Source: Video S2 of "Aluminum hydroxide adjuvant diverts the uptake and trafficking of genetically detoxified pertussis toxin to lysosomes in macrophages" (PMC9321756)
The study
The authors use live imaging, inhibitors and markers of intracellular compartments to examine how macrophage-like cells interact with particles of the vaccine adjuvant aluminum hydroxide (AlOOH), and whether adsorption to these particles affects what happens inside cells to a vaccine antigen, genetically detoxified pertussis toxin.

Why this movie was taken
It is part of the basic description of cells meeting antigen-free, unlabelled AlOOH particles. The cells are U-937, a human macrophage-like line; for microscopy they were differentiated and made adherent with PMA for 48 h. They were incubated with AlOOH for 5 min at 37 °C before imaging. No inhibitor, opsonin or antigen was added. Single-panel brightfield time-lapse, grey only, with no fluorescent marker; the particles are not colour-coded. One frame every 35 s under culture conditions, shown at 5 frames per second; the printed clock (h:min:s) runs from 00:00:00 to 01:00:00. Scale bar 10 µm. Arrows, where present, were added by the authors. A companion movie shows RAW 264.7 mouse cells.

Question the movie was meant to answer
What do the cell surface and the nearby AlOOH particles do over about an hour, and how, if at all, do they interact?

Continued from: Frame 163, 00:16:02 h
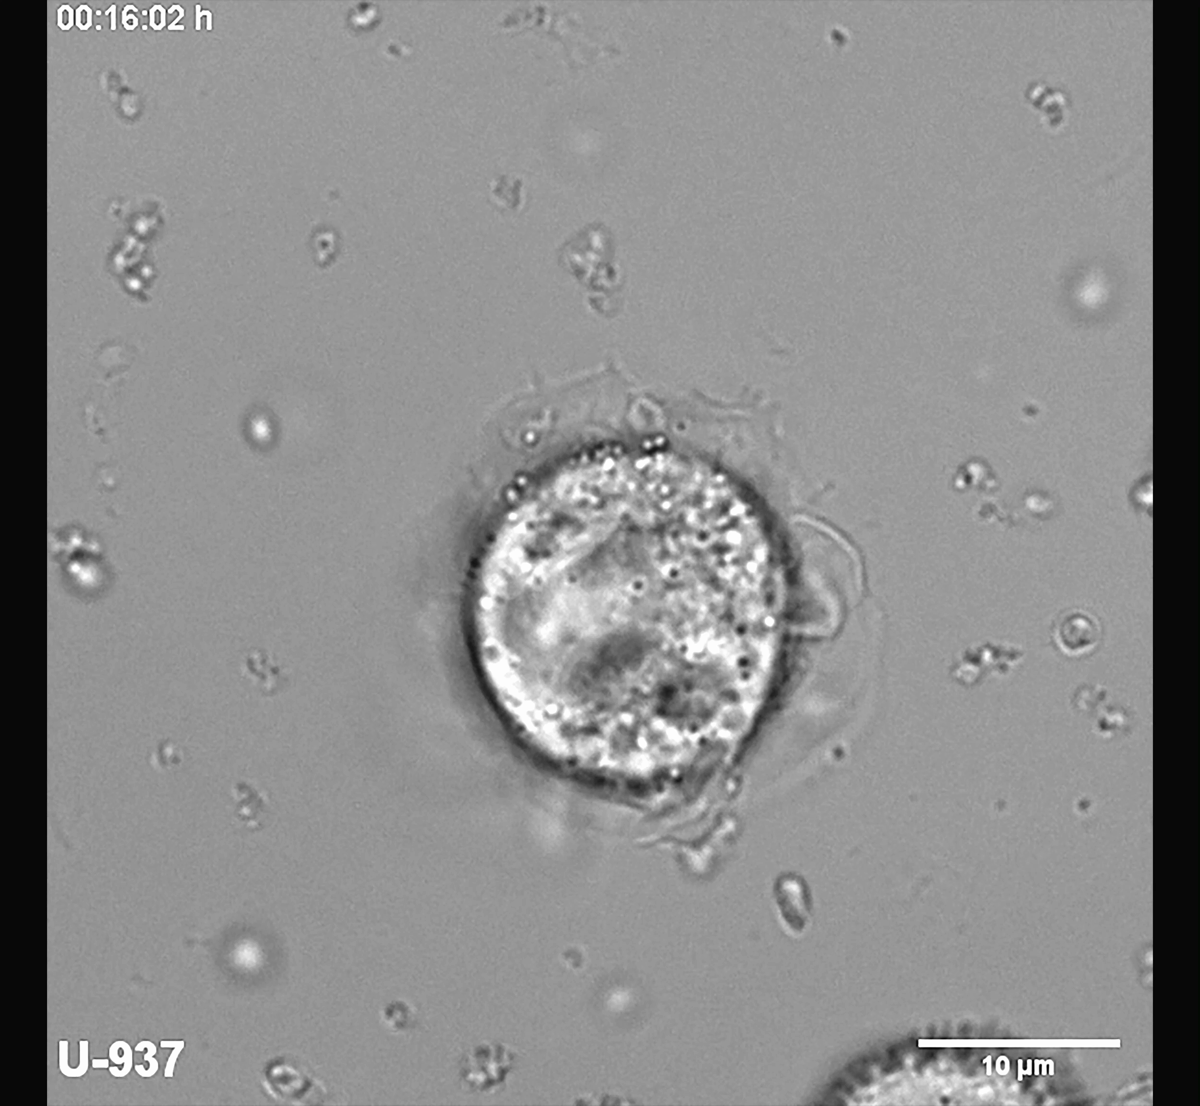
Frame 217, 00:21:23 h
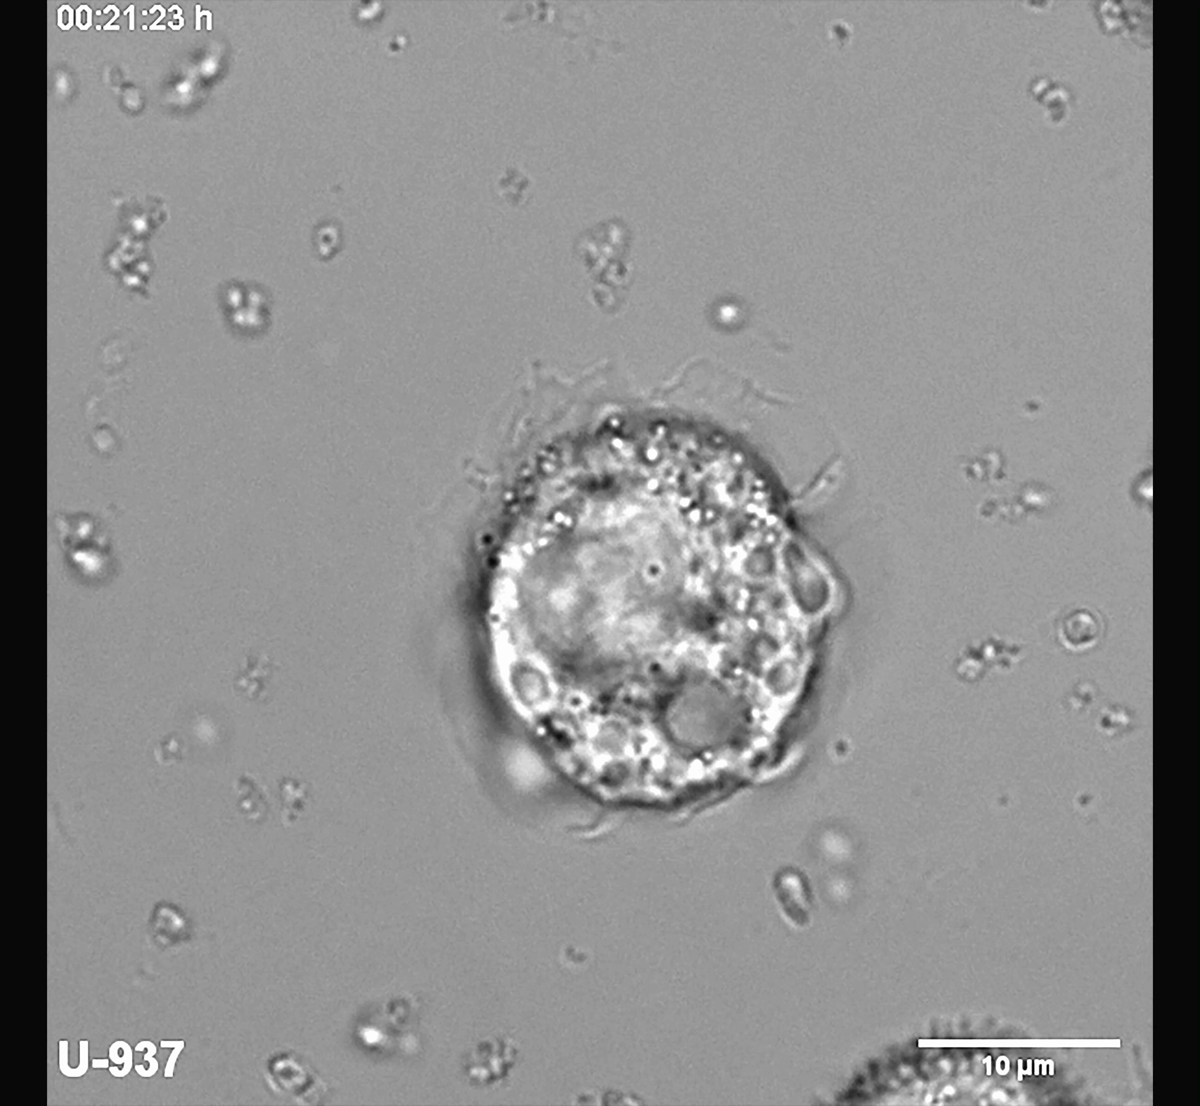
The macrophage now gives the best evidence yet for macropinocytosis, in which ruffles close around fluid. The curled fold collapses by 16:38, and two looped folds stand along the same side at 17:49 before flattening. A fresh loop stands about 3 µm out there at 19:00; at 19:36 it has become a closed-looking ring about 2.5-3 µm across that straddles the margin, by 20:12 it sits inside at about 2 µm, and at 21:23 a slightly smaller clear vesicle lies in the same place, probably the same one. A second oval pocket now bulges farther up that side. Sealing of macrophage ruffles usually involves PI3-kinase (PMC8355319), although PMA can drive macropinocytosis that resists type I PI3-kinase inhibitors (PMC4310286), so the route here is open. A brightfield ring could also be a fold seen edge-on.

A clear vacuole about 4 µm wide sharpens in the lower cytoplasm from 19:36, perhaps by vesicle fusion and swelling, although focus could contribute. No particle is discernible inside these compartments. The cluster at the lower fringe appears to separate from the cell by 17:49, so its contact probably did not become capture. Granules crowd the upper margin, but whether they are inside remains unresolved.

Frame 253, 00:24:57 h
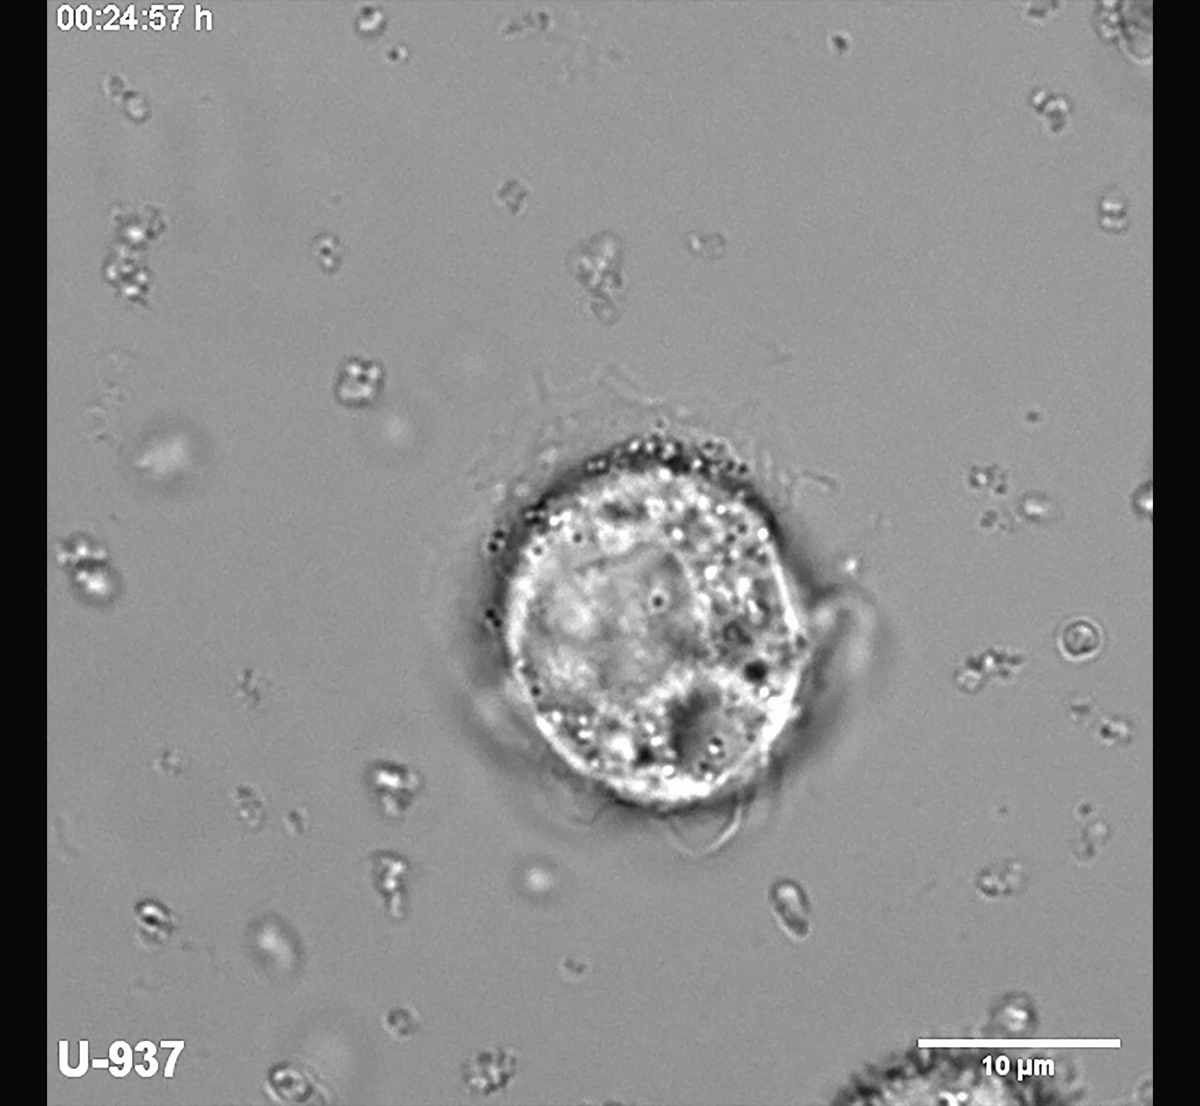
The macrophage appears to draw its surface folds inward and enlarge its vacuolar system, consistent with continuing macropinocytosis. The oval pocket at the margin flattens into the cell outline by 21:59, when several clear vesicles crowd the cytoplasm beside it; they then come and go too quickly to trace, so the pocket's closure remains probable. The large vacuole reaches about 5 µm by 22:34–23:10, with a smaller rounded compartment against its rim. Homotypic fusion with incoming macropinosomes could supply that membrane and fluid, but no fusion is resolved, and the vacuole's blurring by 24:57 may be a focus shift.

Folding also continues. A curl at the lower side crumples against the body by 22:34 and is gone by 23:10, while a new spike at 24:21 gives way to a broad loop 3 µm out. The body narrows by about 2 µm, suggesting renewed cortical contraction.

Granules now line the upper rim, outside the bright cell edge, which favours surface attachment for some, possibly of AlOOH. Larger aggregates drift past or settle nearby without visible capture.

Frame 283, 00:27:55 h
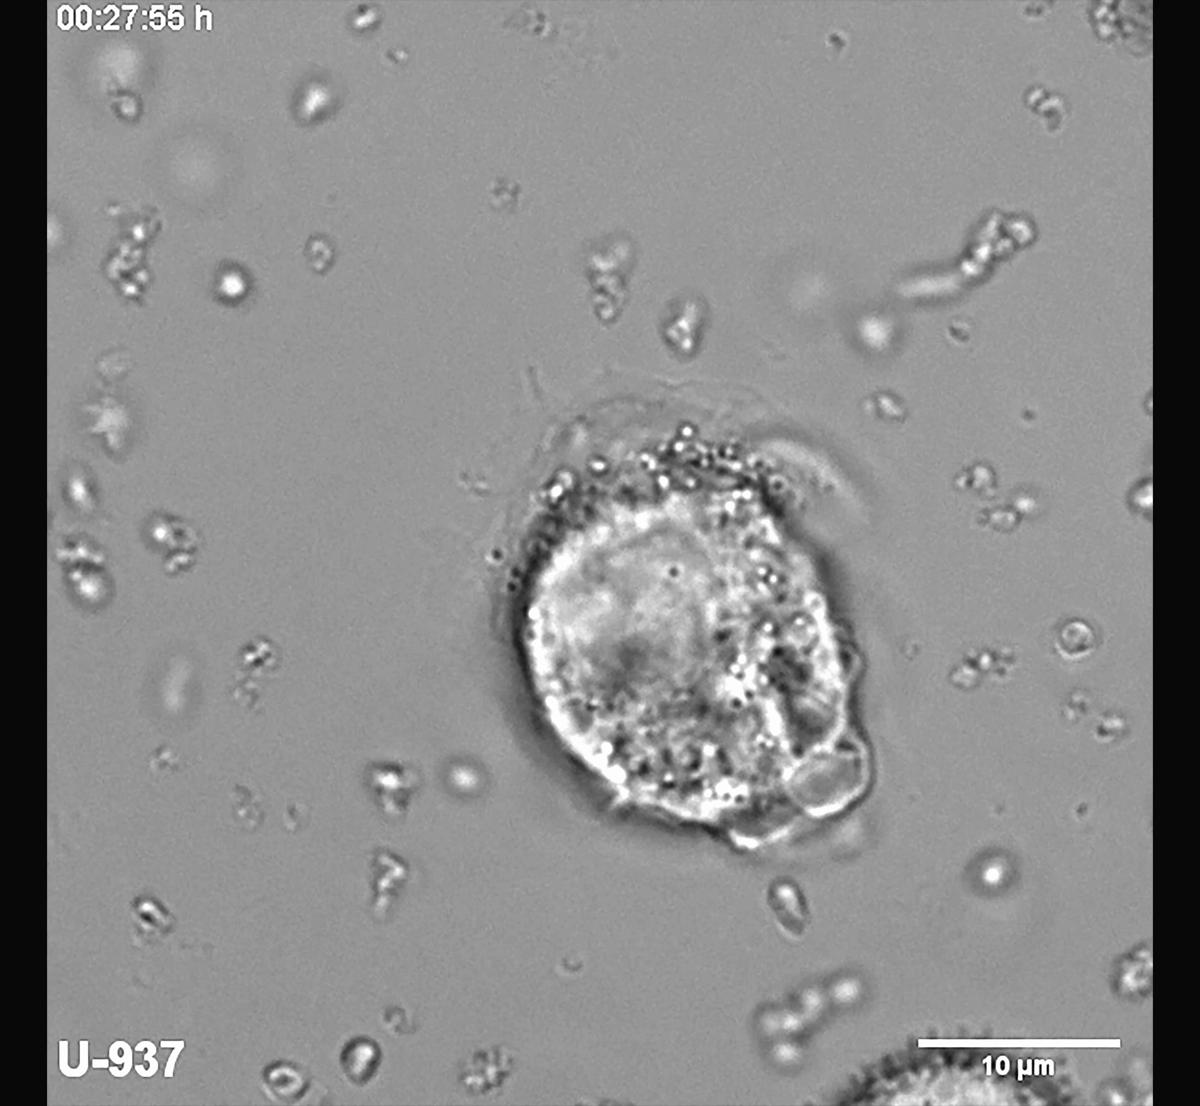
The macrophage concentrates its membrane activity on the lower side nearest the settled rod-shaped particle, forming two candidate macropinocytic cups in succession. A curved veil reaches 5-6 µm out by 26:08; at 26:44 it has folded back over a pocket against the margin. By 27:19 that pocket lies inside the cell outline, and at 27:55 it is an elongated clear compartment. Meanwhile a new loop rises beyond the first fold at 27:19 and becomes a closed-looking ring about 4 µm across by 27:55, drawn partly against the body. Their origin in folded sheets favours sealing macropinosomes, but a pressure-driven bleb is possible for the ring and closure is unproven.

The cell also touches the rod. A faint sheet approaches it at 26:44; at 27:19 a wavy strand 5–6 µm long ends at it, then withdraws by 27:55, leaving the rod in place. Probing again fails to capture.

The large vacuole loses its outline after 25:32, through shrinkage, reshaping or focus. Granules spread into a broader band along the upper rim, with no visible entry.

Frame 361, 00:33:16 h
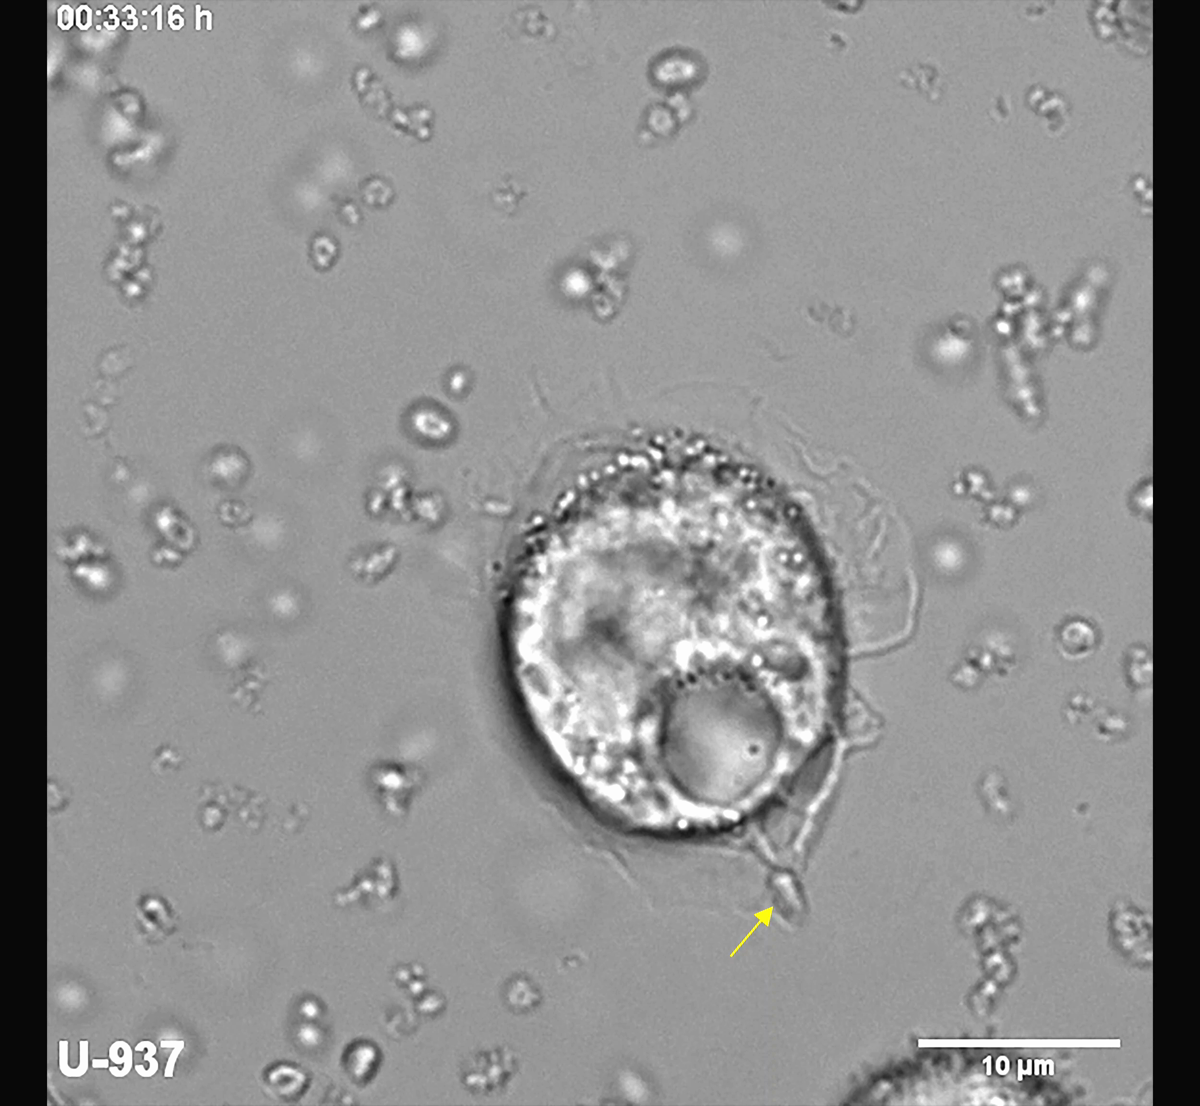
The macrophage builds one giant vacuole and grips the rod-shaped particle again. The ring at the margin at 27:55 is gone by 29:06, when a rounded pocket lies just inside that site beside several clear vacuoles, so the fold probably sealed, though collapse remains possible. Two vacuoles reach about 4 µm each by 32:05. At 32:40 the lower one is over 5 µm wide while the upper has shrunk to about 2.5 µm, and at 33:16 the lower fills about 6 µm beside a remnant of about 2 µm. One grows as its neighbour shrinks, which suggests stepwise transfer through brief fusions, but separate swelling and shrinkage is possible. The giant looks somewhat larger than both combined, so smaller vesicles or water influx may contribute. The granules along its rim could be docked lysosomes, and the dot seen within it may be intraluminal or overlying.

Outside, folds near the rod become two closed-looking loops at the lower margin by 31:29, which flatten against the body. A new loop at 32:40 brings its tip within about 1 µm of the rod. At 33:16 two converging strands in the same place, probably the edges of that folded veil rather than separate filopodia, join the rod to the cell. The rod, marked by the authors' arrow, has barely moved: it is attachment, not yet uptake.

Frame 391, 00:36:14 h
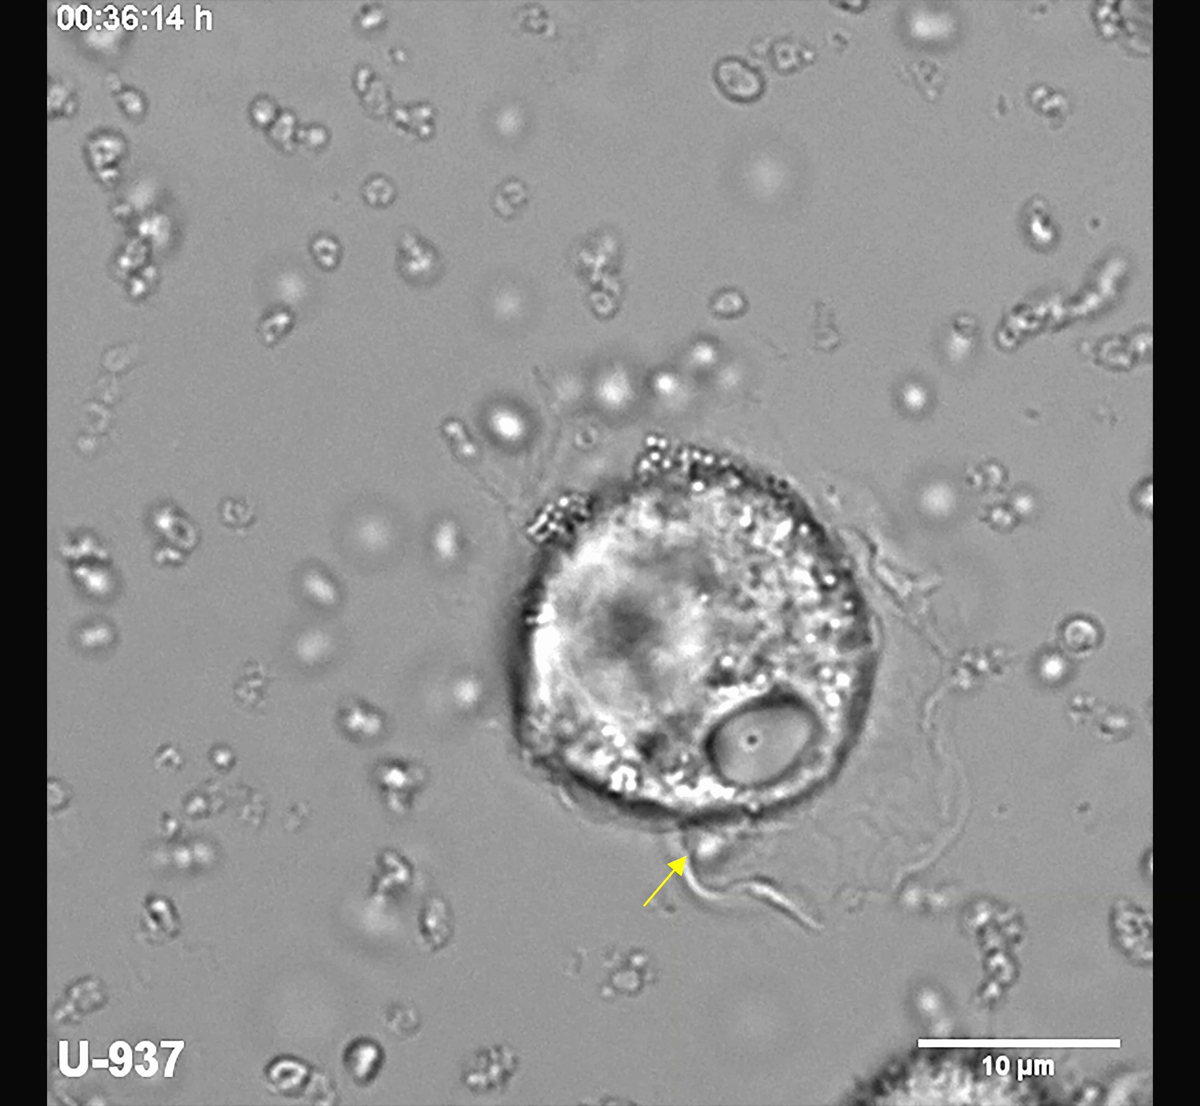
The macrophage converts its grip on the rod into capture. By 33:52 the paired strands have shortened and hauled the rod about 3 µm to the cell margin, roughly 5 µm/min, while nearby settled particles hold position. Such directed movement fits adhesion to a retracting fold or filopodium, powered by actin retrograde flow and perhaps myosin. The rod then stays at the margin as an increasingly blurred body, still outside the cell edge at 36:14 beside a new, long, curled fold, so engulfment is not yet shown.

On the upper rim, the granules gather into two raised clumps, supporting surface attachment for many; membrane and cortical actin flow could herd them together. A new veil spreads about 5 µm from the side opposite the probable nucleus and reaches another aggregate without visibly moving it.

The giant vacuole swells to about 7 µm, then appears smaller and oval by 36:14. Fluid efflux or membrane removal could shrink it, though focus may contribute. The dot moving with it is probably luminal.

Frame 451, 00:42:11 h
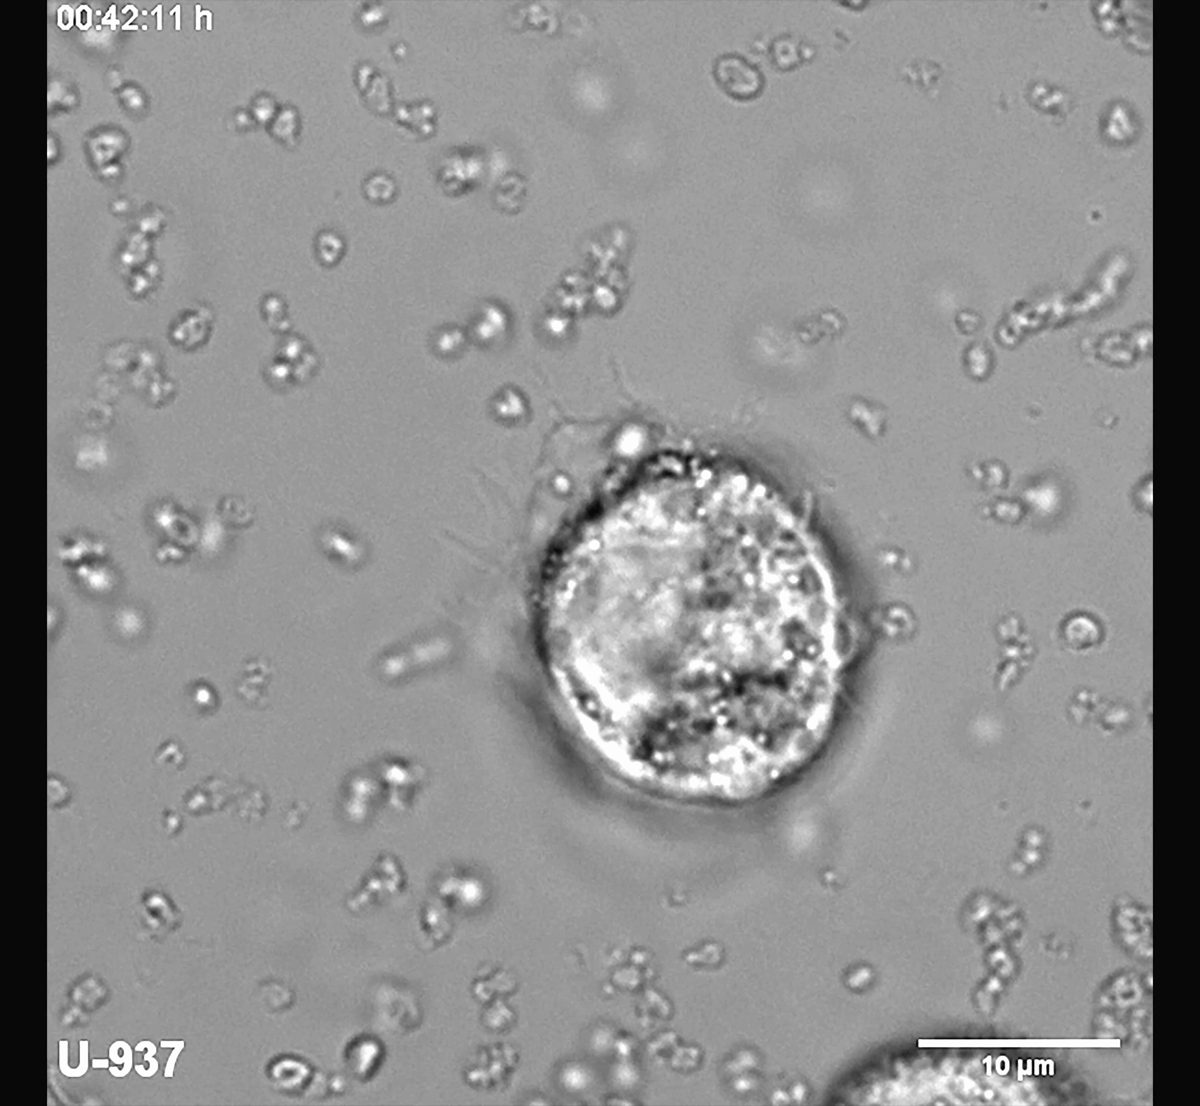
The macrophage probably engulfs the rod. At 36:50 the curled fold has drawn in and encloses it as a small oval against the margin; at 37:25 the fold outlines two rounded pockets there, and the rod is hard to pick out in either. By 38:01 the margin is pulled to a point at that site with no distinct rod outside; by 39:12 that edge is smooth. Rac-driven membrane extension followed by actomyosin contraction could produce this. No phagosome containing the rod is identifiable, so loss of focus or hidden release remains possible.

The giant vacuole shrinks to about 3.5 µm within 35 s and is gone by 38:01, leaving dark, granular cytoplasm. Fluid efflux, tubulation or fusion with the plasma membrane could empty it, though a focus shift may exaggerate the loss. The body also narrows by about 2 µm.

Ruffles flare near the former capture site at 39:12, then collapse. The upper granule clumps flatten and spread along the rim, while a particle in the veil there creeps about 1.5 µm toward the body: adhesion and retrograde flow are plausible, but uptake is not shown.

